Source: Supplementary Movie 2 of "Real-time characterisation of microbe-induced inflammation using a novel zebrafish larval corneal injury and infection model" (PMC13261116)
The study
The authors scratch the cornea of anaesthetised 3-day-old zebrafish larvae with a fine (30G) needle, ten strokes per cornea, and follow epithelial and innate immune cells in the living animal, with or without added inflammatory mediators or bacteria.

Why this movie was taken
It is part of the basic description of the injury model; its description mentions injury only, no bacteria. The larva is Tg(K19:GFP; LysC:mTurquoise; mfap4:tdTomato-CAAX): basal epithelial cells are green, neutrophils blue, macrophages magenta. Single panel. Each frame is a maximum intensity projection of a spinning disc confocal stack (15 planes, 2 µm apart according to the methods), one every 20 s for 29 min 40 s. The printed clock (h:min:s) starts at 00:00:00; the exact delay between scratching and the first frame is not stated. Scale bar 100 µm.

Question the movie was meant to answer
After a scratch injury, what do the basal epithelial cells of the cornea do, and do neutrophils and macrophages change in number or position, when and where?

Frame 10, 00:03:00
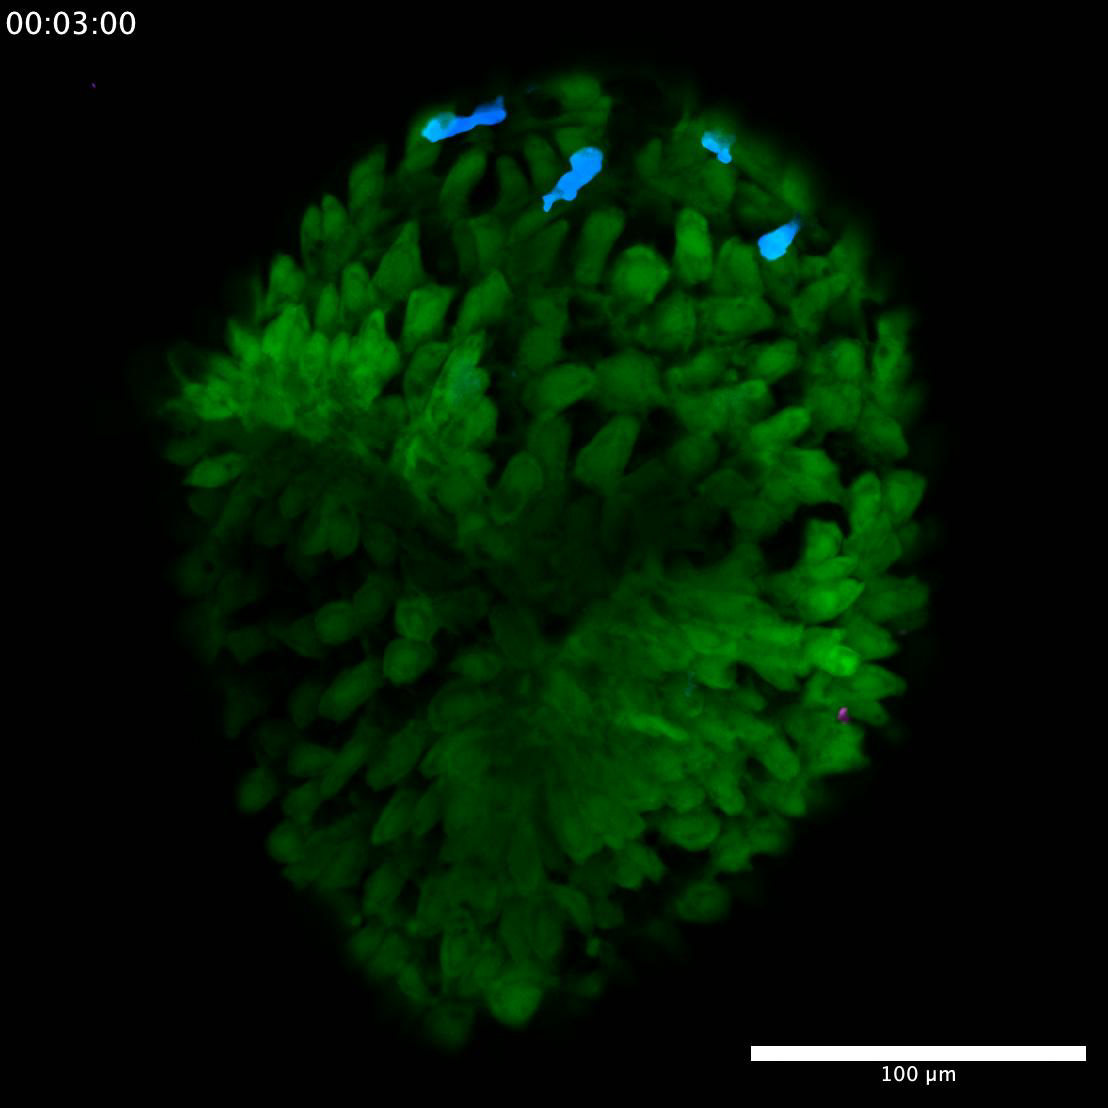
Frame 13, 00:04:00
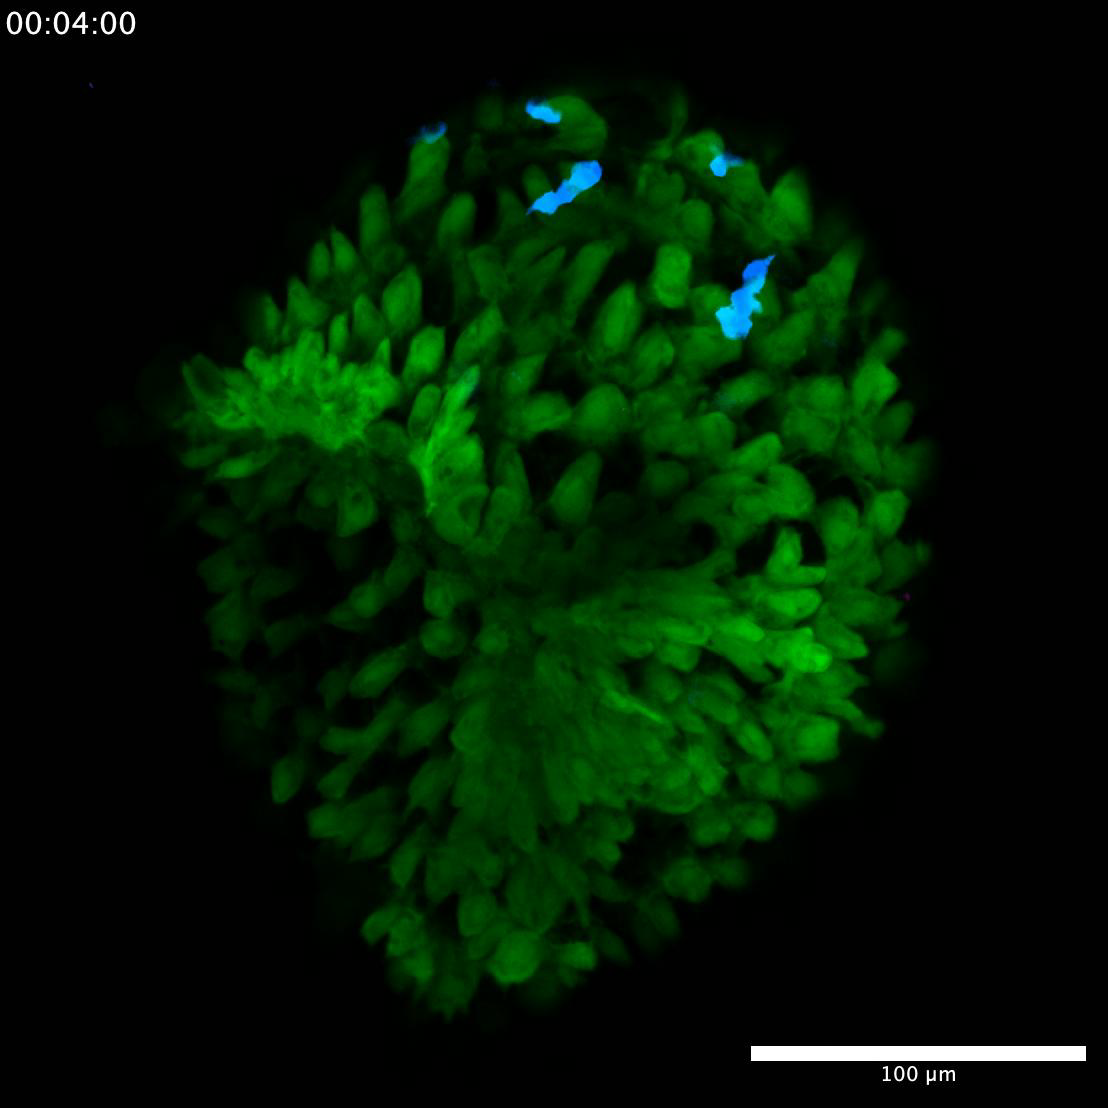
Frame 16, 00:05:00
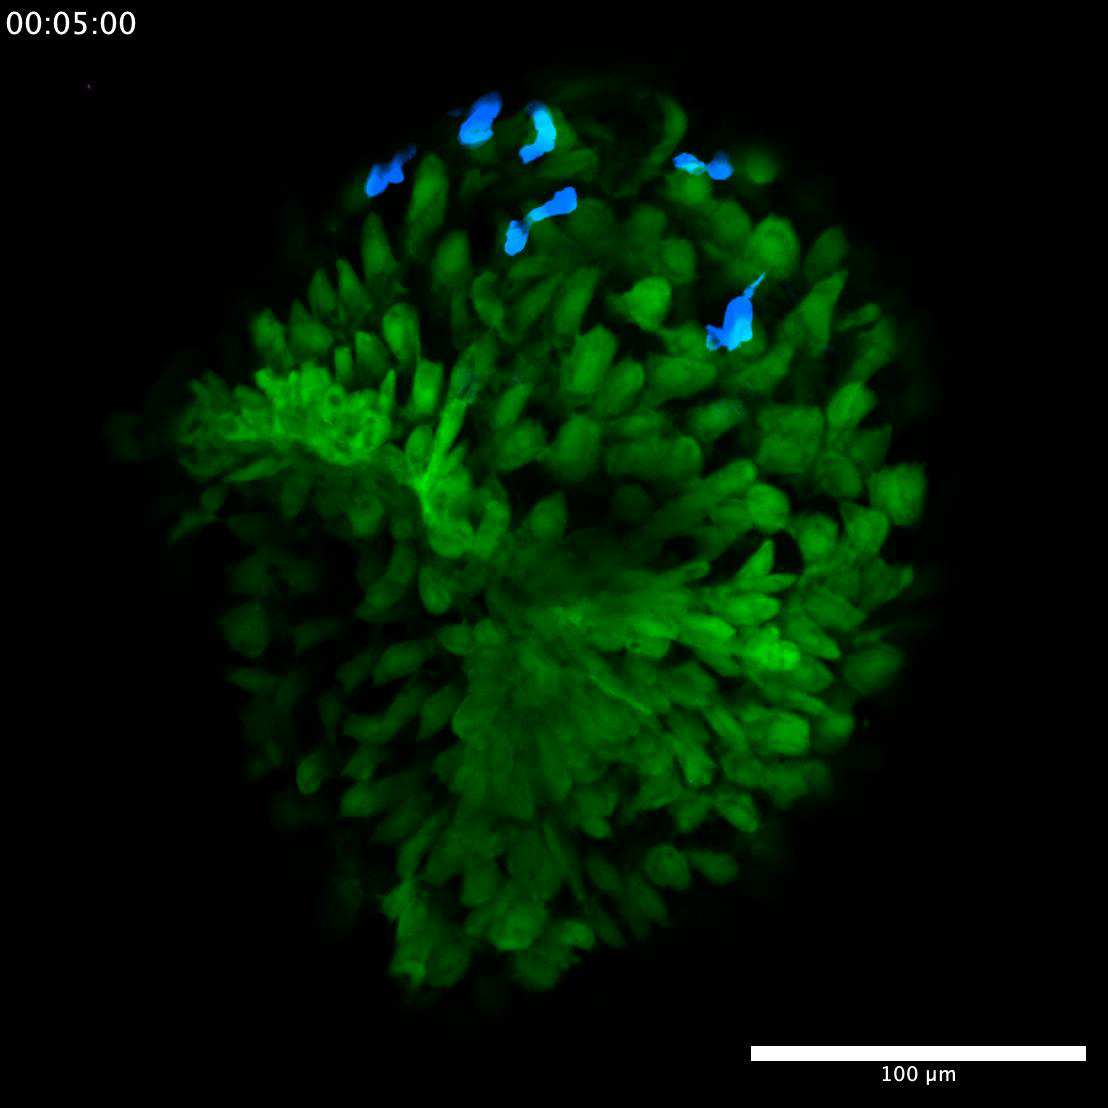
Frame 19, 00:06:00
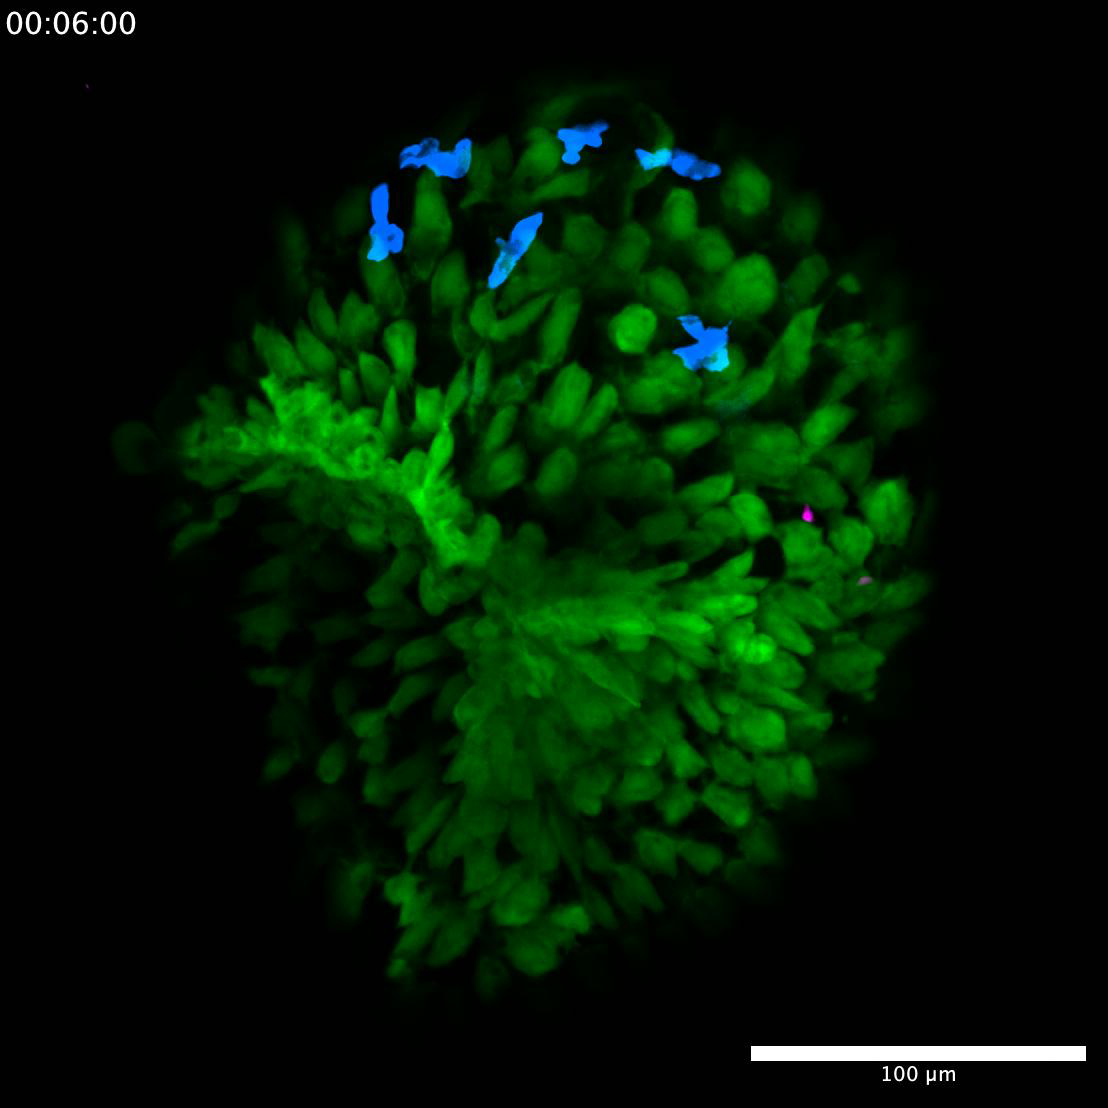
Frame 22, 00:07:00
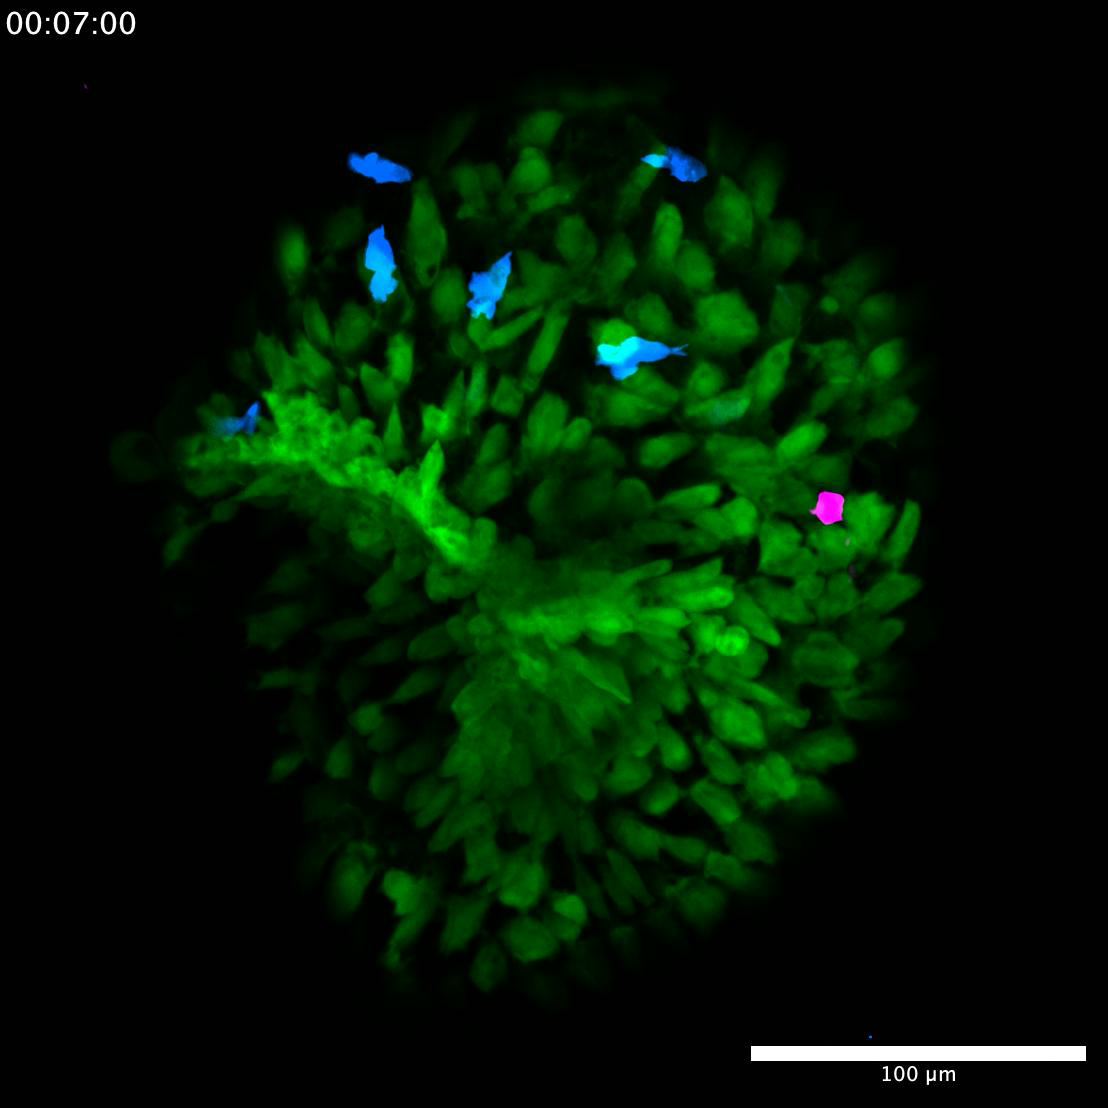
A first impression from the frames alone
Basal migration does not stop on contact: the sheet overshoots for more than 25 min and builds a multicellular fold. Seen: the breach cannot be discerned by 03:00, yet basal cells from opposite sides keep moving inward to 29:40 (about 10 µm/min early, about 1-2 µm/min late). The visible sheet shrinks from roughly 230 by 300 to 160 by 180 µm and a bright fold grows. Known: epithelial wound migration is usually thought to be damped by contact, and in larval tail-fin skin it stops about 15-20 min after wounding (cited in the notes). Inference: edge contact is not the stop signal here. A persistent osmotic, electrical or calcium cue, or unrelieved tension in the invisible periderm dragging the basal layer, could drive it. Periderm contraction is worth testing because only basal cells are labelled.

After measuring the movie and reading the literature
Corneal skin keeps bunching after wound closes
In both filmed fish whose scratched cornea was seen closing, the skin cells kept moving inward for about five or more minutes after the gap disappeared and bunched into a ridge, but the slow half-hour tail was seen in only one of them and may be caused by the eye moving or tilting.

What cannot be tested comes first. There is no z-stack, uninjured mounted control, superficial-layer label or perturbation, so contact in depth, the late tail and the cause stay open. The claim of inflow beyond 25 min failed in the one comparable movie.

When the larval cornea is scratched, the basal sheet sweeps inward and the hole vanishes within minutes. In 2 of 2 larvae filmed during closure, the sheet keeps coming for several minutes more and bunches into a ridge.

In Movie 2 the breach falls from about 10,700 to under 500 µm2 by 02:40. Between 03:00 and 07:00 top cells move 27 µm down, bottom cells 23 µm up and right cells 27 µm left; one shift or rotation cannot do this. The flow method recovers imposed strain and reads zero for none. A ring of tissue drawn at contact shrinks to 29% by 8 min.

Movie 1 is the better check because the eye rim is in view. Its gap is smallest at about 5-6 min. Away from the ridge, convergence is -0.095/min at 6-9 min and -0.036 at 9-12, negative in 6 of 6 intervals, then zero within error to 30 min. The bright ridge grows to 10 min, then fades in area, but the tissue around it shows no clear recoil. Movie 4, from one hour, shows no convergence.

In Movie 2 the late flow is slow, mostly from the right, with some rotation, while the top has nearly stopped. The imaged slab is 15 planes of 2 µm, so a sinking or tilting dome would shrink the visible disc. The disc edge is not a tissue edge: early on cells move 24 µm while it moves 7. The late tail cannot be assigned to migration.

The paper already reports the product: centripetal migration forms a central ridge, citing this movie, which smooths over 24 h, and Fig. 1E shows it. Fig. 5A starts at one hour, too late to test this. In what I read, nothing states that inflow outlasts contact. In tail fin, basal migration ends 15-20 min after injury, which would fit a clock running past closure. That is inference from another tissue.

Surface puckering in the SEM keeps superficial contraction plausible; osmotic or electrical persistence is untested. A burn study had suggested a missing stop signal.

Verdict: brief overshoot seen in 2 of 2 larvae; ridge published; 25-minute persistence in 1 of 2 and possibly geometric; mechanism unknown.

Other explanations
(a) The late tail and shrinking outline come largely from sinking, tilt, deflation or reinflation of the dome within 15 planes x 2 µm. For: one-sided, rotating late flow; falling total green; no late convergence in Movie 1, where the eye rim is visible. Against: some late strain lies beside the ridge. 0.6; not testable without z. (b) Unlabelled superficial layer contracts and drags basal cells. For: surface puckering at 15 min by SEM, rounded surface cells at the wound; purse-string contraction cited in PMC7721437. Against: basal cells there make lamellipodia themselves. About 0.3 as a contributor; untested. (c) Continuing ionic, electrical or osmotic leak. About 0.3; untested. (d) Gap not truly closed when it disappears from the projection, or closed in one layer only. About 0.2; Movie 1 haze and rising dark-area values after 6 min leave room for this. (e) Eye rotation or focus explains everything: rejected for 3-10 min by opposed displacements and Movie 1. (b) and (c) can act together.

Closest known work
PMC13261116 (source, opened): same movie, ridge and smoothing; nothing read there says inflow outlasts contact. Nearest outside paper: PMC7721437 (Kennard and Theriot 2020, opened): larval tail-fin basal cells polarise, migrate and stop within 15-20 min, junctions moving to about 30 min, tissue contracting around the wound. Same time scale; no ridge or contact timing in passages read. PMC11361710 (opened): excessive keratinocyte migration after burn, possibly lacking a stop signal; isotonic medium blocks it. PMC8741998 (opened): adult zebrafish cornea, closure about 3 h, no overshoot in passages searched. PMC13072079 (abstract only): drug-induced skin contraction. Left as new: only the measured order, gap lost first and inflow ending 5 or more min later, in 2 larvae.

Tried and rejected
First dense-flow run gave no output; rerun coarser with controls. Visible patch area dropped as a measure of tissue shrinkage. Movie 1 registration disagreed between regions, so only divergence and relative ring areas are used; controls added. Movie 1 dark area rises again after 6 min, so closure time is approximate. Movie 4 speeds invalid (scale bar misread). Movie 4 expansion, claimed in an earlier draft, withdrawn: with overlays masked 22 of 26 intervals are positive but the mean is 0.0003 +/- 0.0028; controls pass. Movie 1 tissue recoil also withdrawn: off-ridge divergence does not support it.

